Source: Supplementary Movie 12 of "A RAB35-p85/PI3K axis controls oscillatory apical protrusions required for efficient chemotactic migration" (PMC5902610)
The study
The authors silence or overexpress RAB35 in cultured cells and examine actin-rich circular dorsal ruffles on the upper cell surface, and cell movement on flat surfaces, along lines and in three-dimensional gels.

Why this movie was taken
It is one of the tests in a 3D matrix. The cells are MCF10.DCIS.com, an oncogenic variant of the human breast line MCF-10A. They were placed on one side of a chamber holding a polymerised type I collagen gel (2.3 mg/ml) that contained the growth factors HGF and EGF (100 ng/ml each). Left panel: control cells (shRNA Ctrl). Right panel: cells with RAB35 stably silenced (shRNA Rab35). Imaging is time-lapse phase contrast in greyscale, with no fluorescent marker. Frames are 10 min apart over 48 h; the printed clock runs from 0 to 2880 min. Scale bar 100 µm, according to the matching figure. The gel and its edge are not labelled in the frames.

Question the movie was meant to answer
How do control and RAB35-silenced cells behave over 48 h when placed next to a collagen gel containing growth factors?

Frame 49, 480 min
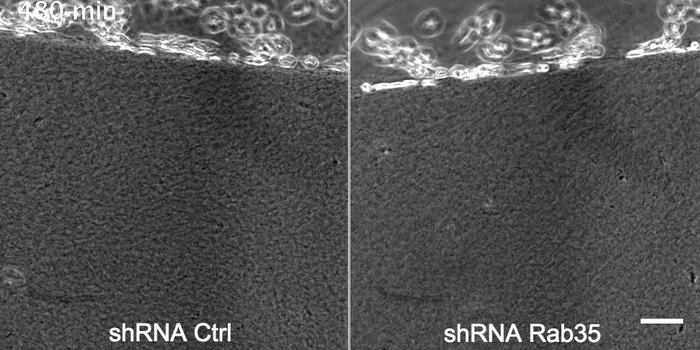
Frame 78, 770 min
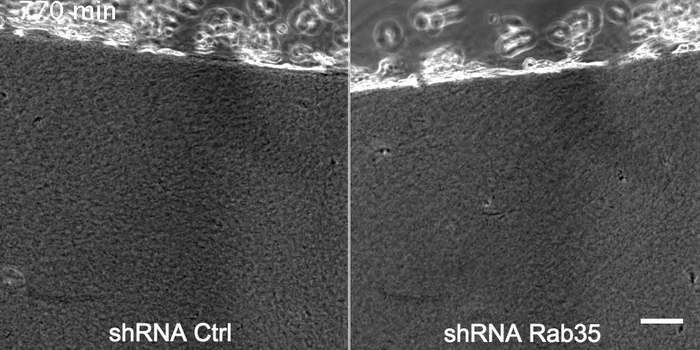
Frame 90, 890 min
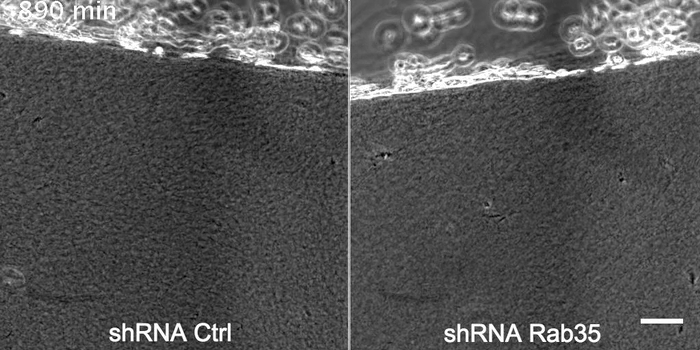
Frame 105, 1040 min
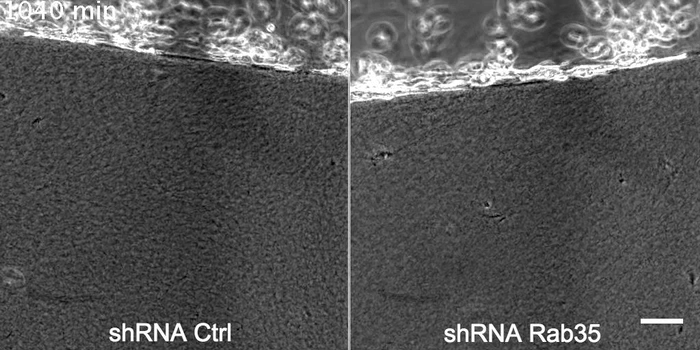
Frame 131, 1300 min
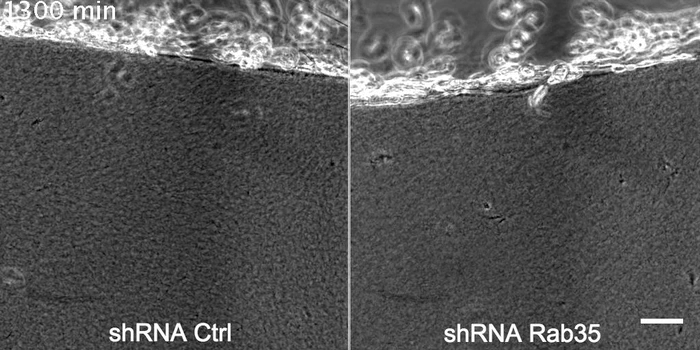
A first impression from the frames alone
The gel under the silenced cells reverses its strain and recedes hours before any cell enters. Gel texture first creeps toward the cells in both panels. Under the silenced band only, it then steps back from about 800 min, 12-20 µm by 890 min and further by 1300 min, with smaller shifts at greater depth. The depth gradient argues against stage drift. The band may load or compress the matrix collectively before invasion, by pushing, edge-parallel tension or crowding. A RAB35 effect on contractility is possible, but the silenced band is also locally thicker, and one field cannot separate the two.

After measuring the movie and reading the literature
Collagen creeps toward cells, then moves back
In both filmed fields a collagen gel first crept toward the breast cancer cells lining its edge and then moved back, strongly (about 25 µm) and hours before visible cell entry beside RAB35-silenced cells, weakly (about 5 µm) and at about the time of first entry beside control cells; the cause is untested.

The cause of this motion cannot be tested here: no cell-free gel, replicate field, inhibitor or rescue was filmed. What is seen is clear. Beside a layer of breast cancer cells, collagen first creeps toward the cells, then moves back, in 2 of 2 fields. By 650 min it had approached by 7 µm beside control and 11 µm beside RAB35-silenced cells, in 124 of 124 and 122 of 122 tracked windows. Beside silenced cells it then recedes 14.5 µm by 890 min and 25 µm by 1300 min near the edge, and 8 µm some 400 µm away. Strain is about 4% normal to the edge and at most 0.3% along it. A genuine stage jump shifted every depth nearly equally. So this is deformation, not drift, focus or zoom.

The first reading needs narrowing. Control gel also turns: 33 of 124 windows had receded by 890 min, but 112 of 112 by 1300 min, by 5 µm near the edge. The silenced reversal starts at 630-700 min, not 800. It spans the whole edge and is weakest in the column with most bright material. It precedes visible entry by about 6-11 h in the silenced field; in control a faint mark lies below the edge when recession is only beginning. "Before entry" therefore holds in 1 of 2 fields, within one focal plane.

Cell traction followed by collective compression is the likeliest account, at only about 45%. The silenced gel passes its starting position in 112 of 115 windows, so release of pulling built up during the movie is not enough there; in control, 8 of 112 do, so release may suffice. Several measurements fail to support a cell trigger. The silenced edge was already 95% covered before the reversal, and coverage then fell; it correlates negatively with compression rate there and positively in control. Thickness gives no consistent lag. The dark line between band and gel may be a fluid cleft, against direct pushing, or compacted collagen. Passive swelling and shrinkage remains a serious rival.

The paper reports invasion and speed only; Fig. 6d shows the shifted edge without comment. The nearest paper opened, PMC4896628, shows spheroids pushing collagen at their surface while pulling it farther out, before invasion. What is left is a long-range change of sign at a flat edge. The larger amplitude with RAB35 silencing is one field against one and cannot be credited to RAB35. Cell-free gels and replicate fields would decide first, then beads in z, myosin and protease inhibitors, and rescue.

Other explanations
(1) Passive gel change (swelling then shrinkage, osmotic or thermal settling, partial detachment, in sealed home-made chambers): about 30%. For: long range, nearly uniform along the edge, starts at frame 1, both fields turn within hours of each other, and no measured cell feature predicts it consistently. Against: amplitude differs 3-5 fold and control has no strain step at frames 79-83. Needed test, a cell-free gel, cannot be run.
(2) Elastic recoil after loss of adhesion or local collagen breakdown: about 20%, possibly the main part in control, which is near its start at 1300 min (8 of 112 windows beyond it). Against in silenced: 112 of 115 windows overshoot, unless the gel was already stretched at 0 min.
(3) Stage drift, focus or magnification: under 3%. Graded with depth, almost no edge-parallel strain; real drift looks different.
(4) Bright halo biasing windows: under 2%; motion persists 380-450 µm away.
Separate question, what makes the two panels differ: a RAB35-specific change in force is about 10%; 1 field against 1, with different edge tilt and seeding, so chamber or seeding differences suffice.

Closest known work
Nearest: PMC4896628 (opened, passages): CT26 spheroids deform collagen before cells leave; collagen at the surface is pushed outward by growth while 30 µm away it is pulled in. Same: pre-invasive deformation, pushing and pulling. Differs: there the two are simultaneous and zoned; here the field out to about 450 µm switches sign at a flat edge. That switch is all that is left as new.
PMC11069407 (opened, passages): glioblastoma spheroids contract the far gel before migration, by surface tension and poroelasticity; mentions others' reports of gel expansion or relaxation. Differs: no reversal in the passages seen.
PMC11078555 (opened, passages): MCF-10A spheroids displace collagen without cells escaping; no reversal in the passages seen.
PMC12714399 (opened, passages): HGF raises matrix deformation rate around MDCK cysts; no sign reversal in the passages seen.
PMC3972096 (opened): keywords gave nothing relevant.
PMC13768457 (abstract only): pre-invasive compaction in MDA-MB-231 spheroids.
PMC5589913 (abstract only): Rab35 and contractile steps in fly epithelium; no gel.

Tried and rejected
My own earlier idea that the reversal starts when the cell line becomes continuous: tested and rejected. Silenced coverage was 0.95 at frame 66, 0.89-0.90 at frames 70-80 with a gap of 31-33 px, and 0.99 only at frame 116; r = -0.48 in frames 66-131. Column thickness as predictor of recession: not supported. Rate correlation of bright-band thickness and strain: best 0.61 at lag -10 frames silenced, 0.61 at lag +15 control, so no consistent order. Direct matching to frame 66 decorrelated for distant frames; replaced by edge-aligned chained tracks. Rows at 18 px depth dropped (minimum peak 0.38 silenced). Bottom row in a check ignored (fixed printed labels). Late control strain of about -4.5% not used because near windows are lost. Searches for RAB35 with gel contraction, or for gel pushing at a flat edge, gave no direct match.

